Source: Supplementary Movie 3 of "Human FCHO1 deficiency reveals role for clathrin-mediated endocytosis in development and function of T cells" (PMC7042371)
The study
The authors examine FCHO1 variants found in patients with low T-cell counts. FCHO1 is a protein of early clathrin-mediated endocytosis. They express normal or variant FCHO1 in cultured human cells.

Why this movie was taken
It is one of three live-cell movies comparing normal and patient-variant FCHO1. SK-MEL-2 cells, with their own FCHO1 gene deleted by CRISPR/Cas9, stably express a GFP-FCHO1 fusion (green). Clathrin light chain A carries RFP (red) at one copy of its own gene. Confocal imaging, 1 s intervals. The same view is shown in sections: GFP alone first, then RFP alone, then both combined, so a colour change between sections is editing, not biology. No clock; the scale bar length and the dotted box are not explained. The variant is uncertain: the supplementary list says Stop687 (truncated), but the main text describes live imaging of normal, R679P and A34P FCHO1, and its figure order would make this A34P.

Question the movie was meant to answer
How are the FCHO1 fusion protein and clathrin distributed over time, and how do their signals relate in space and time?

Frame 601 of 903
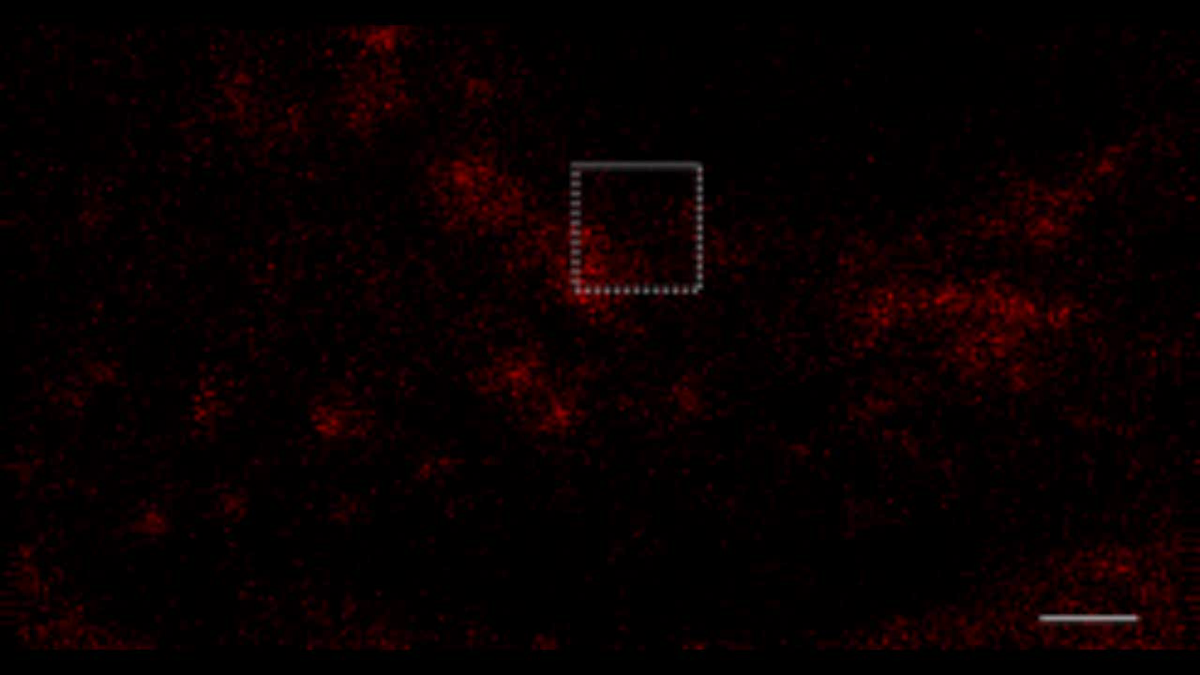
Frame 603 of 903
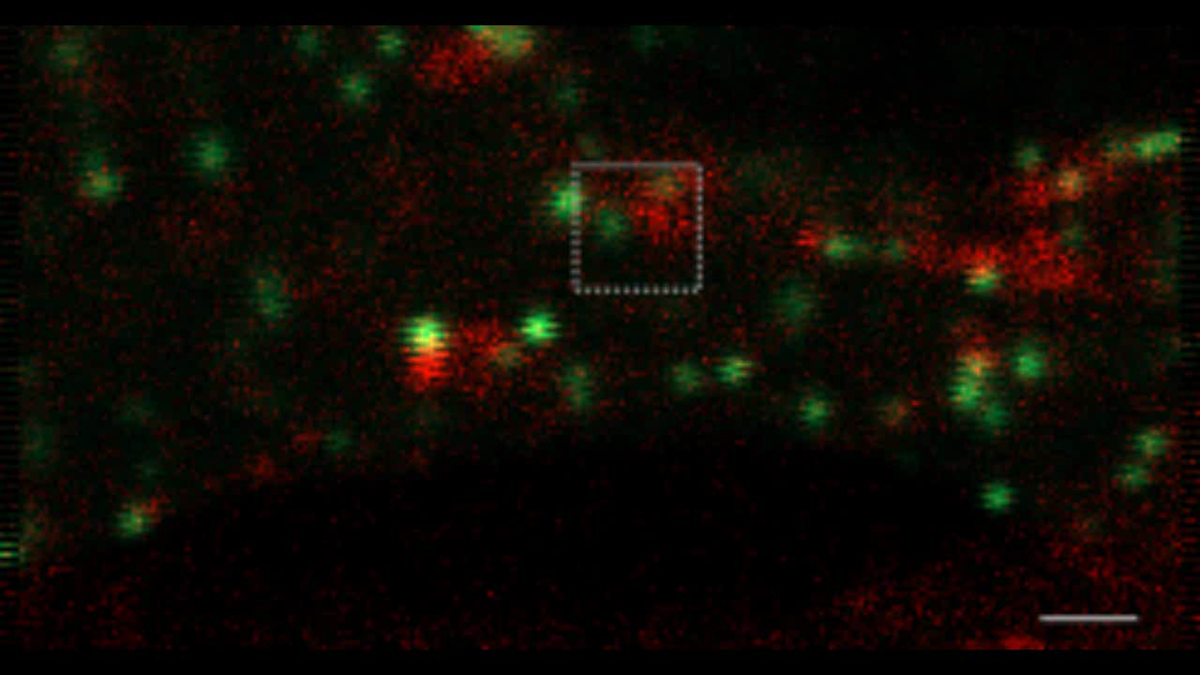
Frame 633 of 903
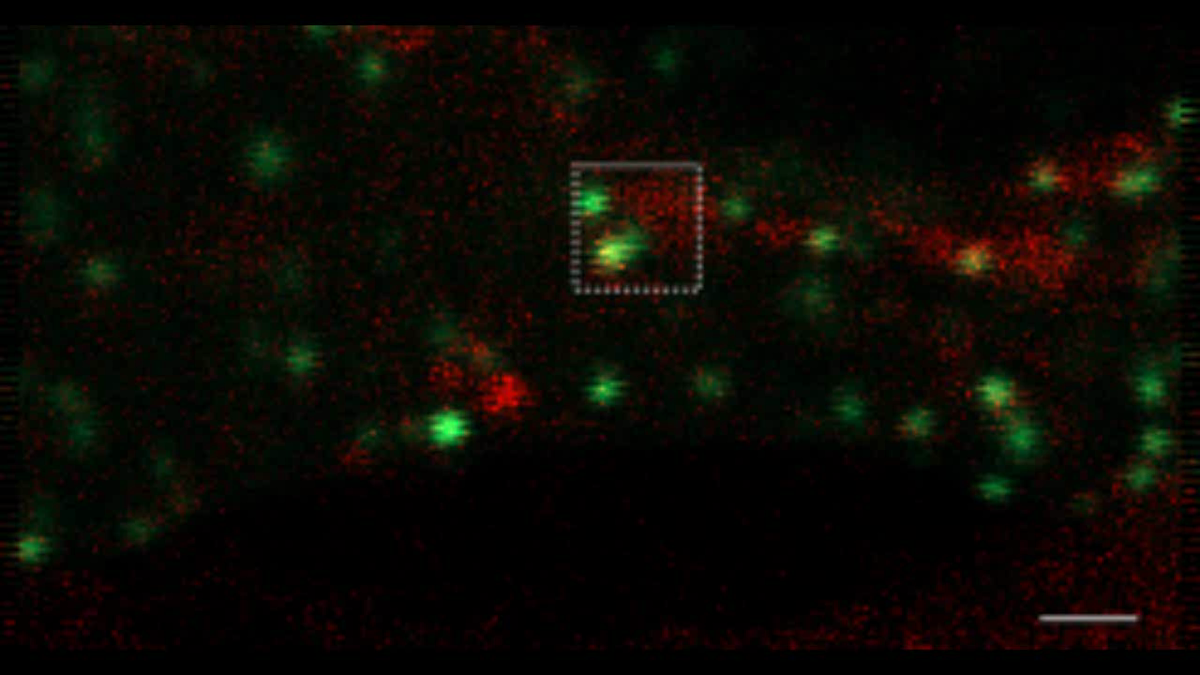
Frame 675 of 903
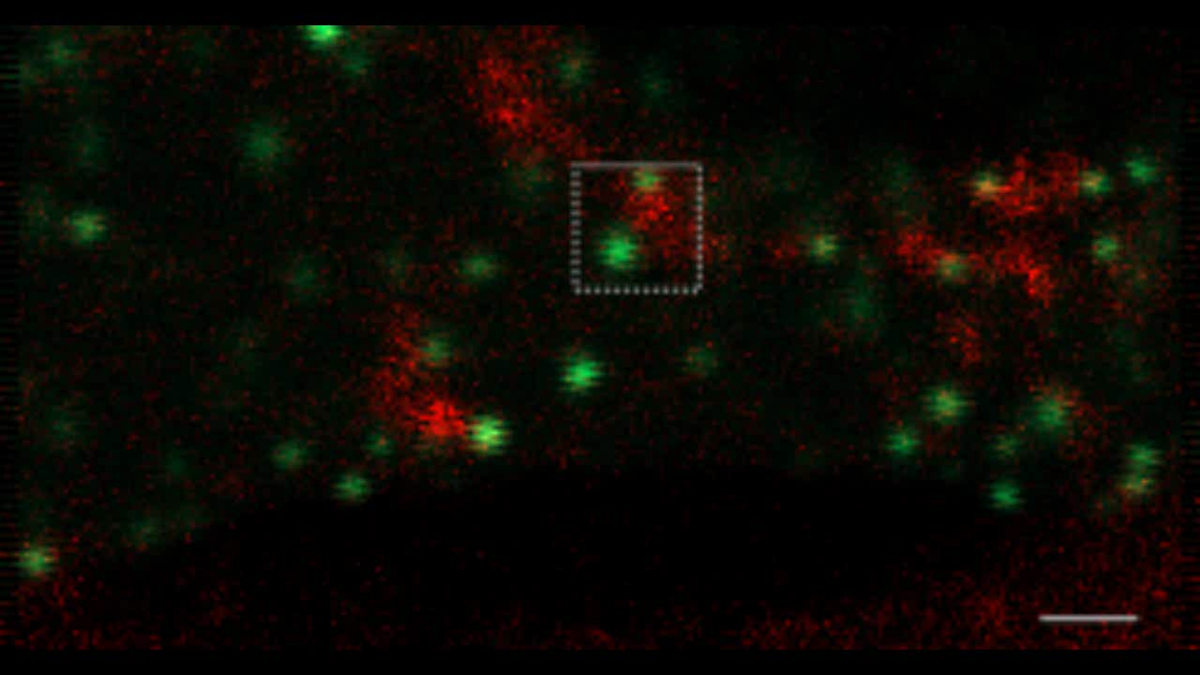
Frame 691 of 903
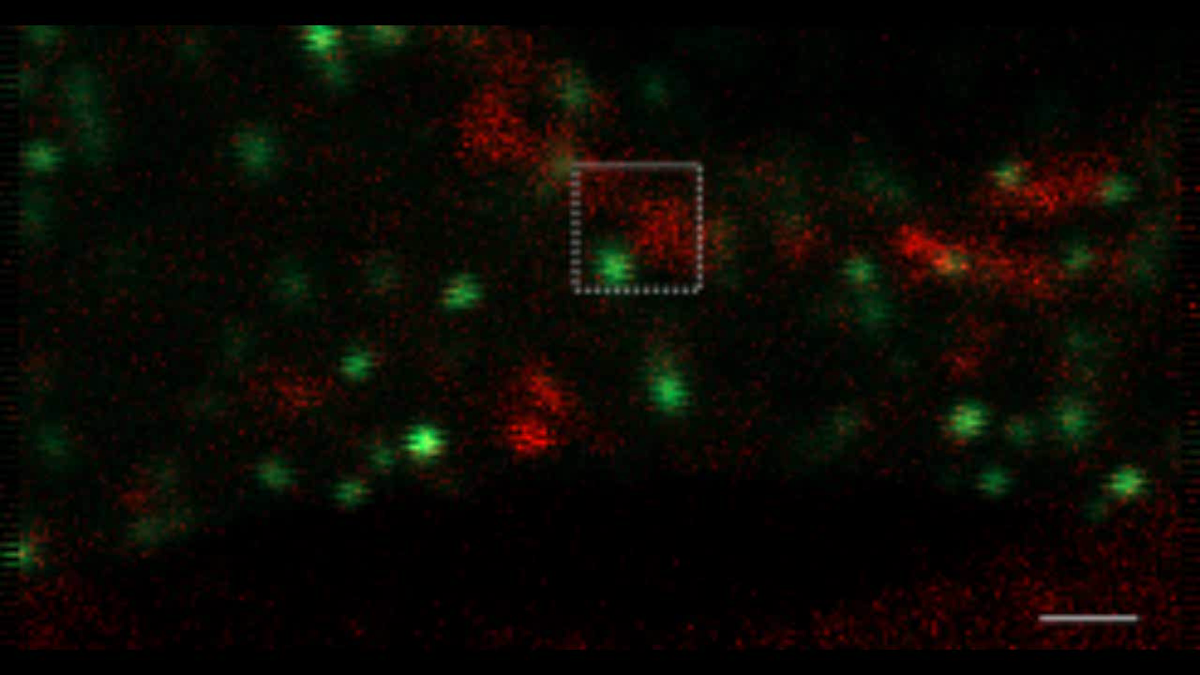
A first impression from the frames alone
One mobile FCHO1 body may pick up clathrin after touching a clathrin-bearing structure, then carry it to another body. Seen: the bright body beside the compact clathrin structure is almost pure FCHO1 at frames 603 and 619. By frame 633 a bright body in the box is strongly mixed with clathrin, and it is still mixed at 645. Clathrin alone at the matching times (frames 336 and 361) shows a small spot at the same positions in the box, so the signal is a real focus in that channel. The mixed body looks single with its neighbour, then is gone by 671, and the body left behind is clathrin-poor. At 671 mixed bodies lie against the compact clathrin structure. Inference: a body could acquire clathrin membrane or clathrin protein by contact, carry it for about 30 s and perhaps return. Such a hand-over would differ from coat assembly in place. Identity during the fast move between frames 628 and 633 and during the departure is not secure.

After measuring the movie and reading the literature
Mutant FCHO1 clump travels with clathrin-bearing piece
In one event, a fast-moving FCHO1 clump left a clathrin-rich structure at the same time and along the same path as a small piece of clathrin, but the clump that later moved back carried no extra clathrin, and pick-up by touch was not shown.

This is one event in one cell, seen in one plane. Whether the FCHO1 clump and the clathrin were attached could not be tested: there is no GFP-only control, membrane marker or volume imaging, and no chance-overlap test was run. The cell is probably A34P despite its Stop687 label, since the paper says Stop687 forms no puncta and A34P forms fast-moving, merging aggregates.

The reader was right that a real clathrin focus turns up in the box. In the clathrin-only section the compact structure puts out a tail at frame 325; a blob moves away at 327 to 331 and is inside the box at 333. The bright FCHO1 body makes the same journey in merged frames 625 to 633. This is not coat assembly in place, nor spill-over alone.

Acquisition by touch is not shown. The body already lies against the compact structure at frame 603. Its net red-to-green ratio is 0.10 to 0.23 there, 0.19 to 0.27 in transit and 0.28 to 0.57 in the box; in 37 other tracks the median is 0.16 and the 95th percentile 0.32. None of 3 transit frames stands out, so the link during travel rests on the matched path. In the box 7 of 8 frames exceed the 95th percentile, but a clathrin haze lies beside it. Neighbour B, close to the same haze, stays at a raw ratio of 0.31 to 0.39 against 0.49 to 0.95, until the two become equal at 649.

The ending differs from the reader's account. From about 651 to 665 two or three bodies overlap and only look like one. The focus is present at 665-666 and gone at 667-668. The body that runs back to the compact structure has ratio 0.08 to 0.17, and the one left behind 0.03 to 0.11: 0 of 2 keep clathrin. The mixed colour at 671 is overlap, gone at 673.

The simplest account is that a clathrin-bearing carrier broke away with an FCHO1 clump attached or alongside. Clathrin detaching with ARF1 tubules is published (PMC11567898). A34P still binds EPS15 and colocalises with adaptin, which offers a possible but untested link. What remains new is small: a clump said not to interact with clathrin accompanied a clathrin focus once. The averaged Fig. 3b trace is flat and Movies 1 and 2 contain no such bodies. Overlap without attachment is a serious rival.

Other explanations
1. Overlap without attachment: clump and clathrin carrier used the same track, or the box focus belongs to the adjacent haze. For: single plane, tail to the haze, 13-15 px offsets between channels at 631 and 665, ordinary transit ratio, separation at 665-667. Against: matched timing and path in 627-633. About 35%.
2. True contact hand-over onto a clump that had none. For: 0.10-0.13 at 609, 611 and 619, and 0.28-0.57 in the box. Against: the clump already lies against the compact structure at frame 603, so there is no pre-contact baseline; the red leaves as an extended piece; 0 of 2 bodies followed after the split keep it. About 10%.
3. Spill-over or video colour artefact as the whole cause. Against: the focus is in the RFP-only section, and neighbour B lacks it. Spill-over into the camera's red detector could still add to it, and may explain ordinary bodies. About 3%.
4. Coat assembly in place in the box. Against: the focus is seen travelling in. About 2%.

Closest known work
Nearest paper opened: PMC11567898 (passages). Clathrin clusters translocate with ARF1 tubulo-vesicular compartments and detach from the TGN with the tubule; the authors warn that without the membrane label this looks like a moving vesicle. Same: clathrin leaving a clathrin-rich structure as a moving piece. Left as new: only that an FCHO1 clump, probably A34P, made the same move, once.
PMC7042371 (source, opened): A34P aggregates are mobile and merge, with stated absence of clathrin interaction.
PMC9064294 (abstract only): excess yeast Ede1, the Eps15 homologue, forms condensates that recruit other endocytic proteins.
PMC9359993 (abstract only): kiss-and-run of Rab5 vesicles with sorting endosomes; cargo, not coat, passes.
PMC4921775 (abstract only): Fcho, Eps15 and AP-2 nanoclusters at coat initiation.

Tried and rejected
Spill-over as the whole cause (focus present in RFP-only). Section misalignment. Clathrin-carrying return (0.08-0.17 after 667). First nearest-peak tracker switched to neighbour B at 635; replaced by peak lists and hand-assigned positions. A three-Gaussian red fit was written but not used. Box match to Fig. 3a found nothing clear. Not done: time-shuffled test of the path match, checking the 2 automated episodes by eye, 1 s tracking of green (only every second frame is kept).

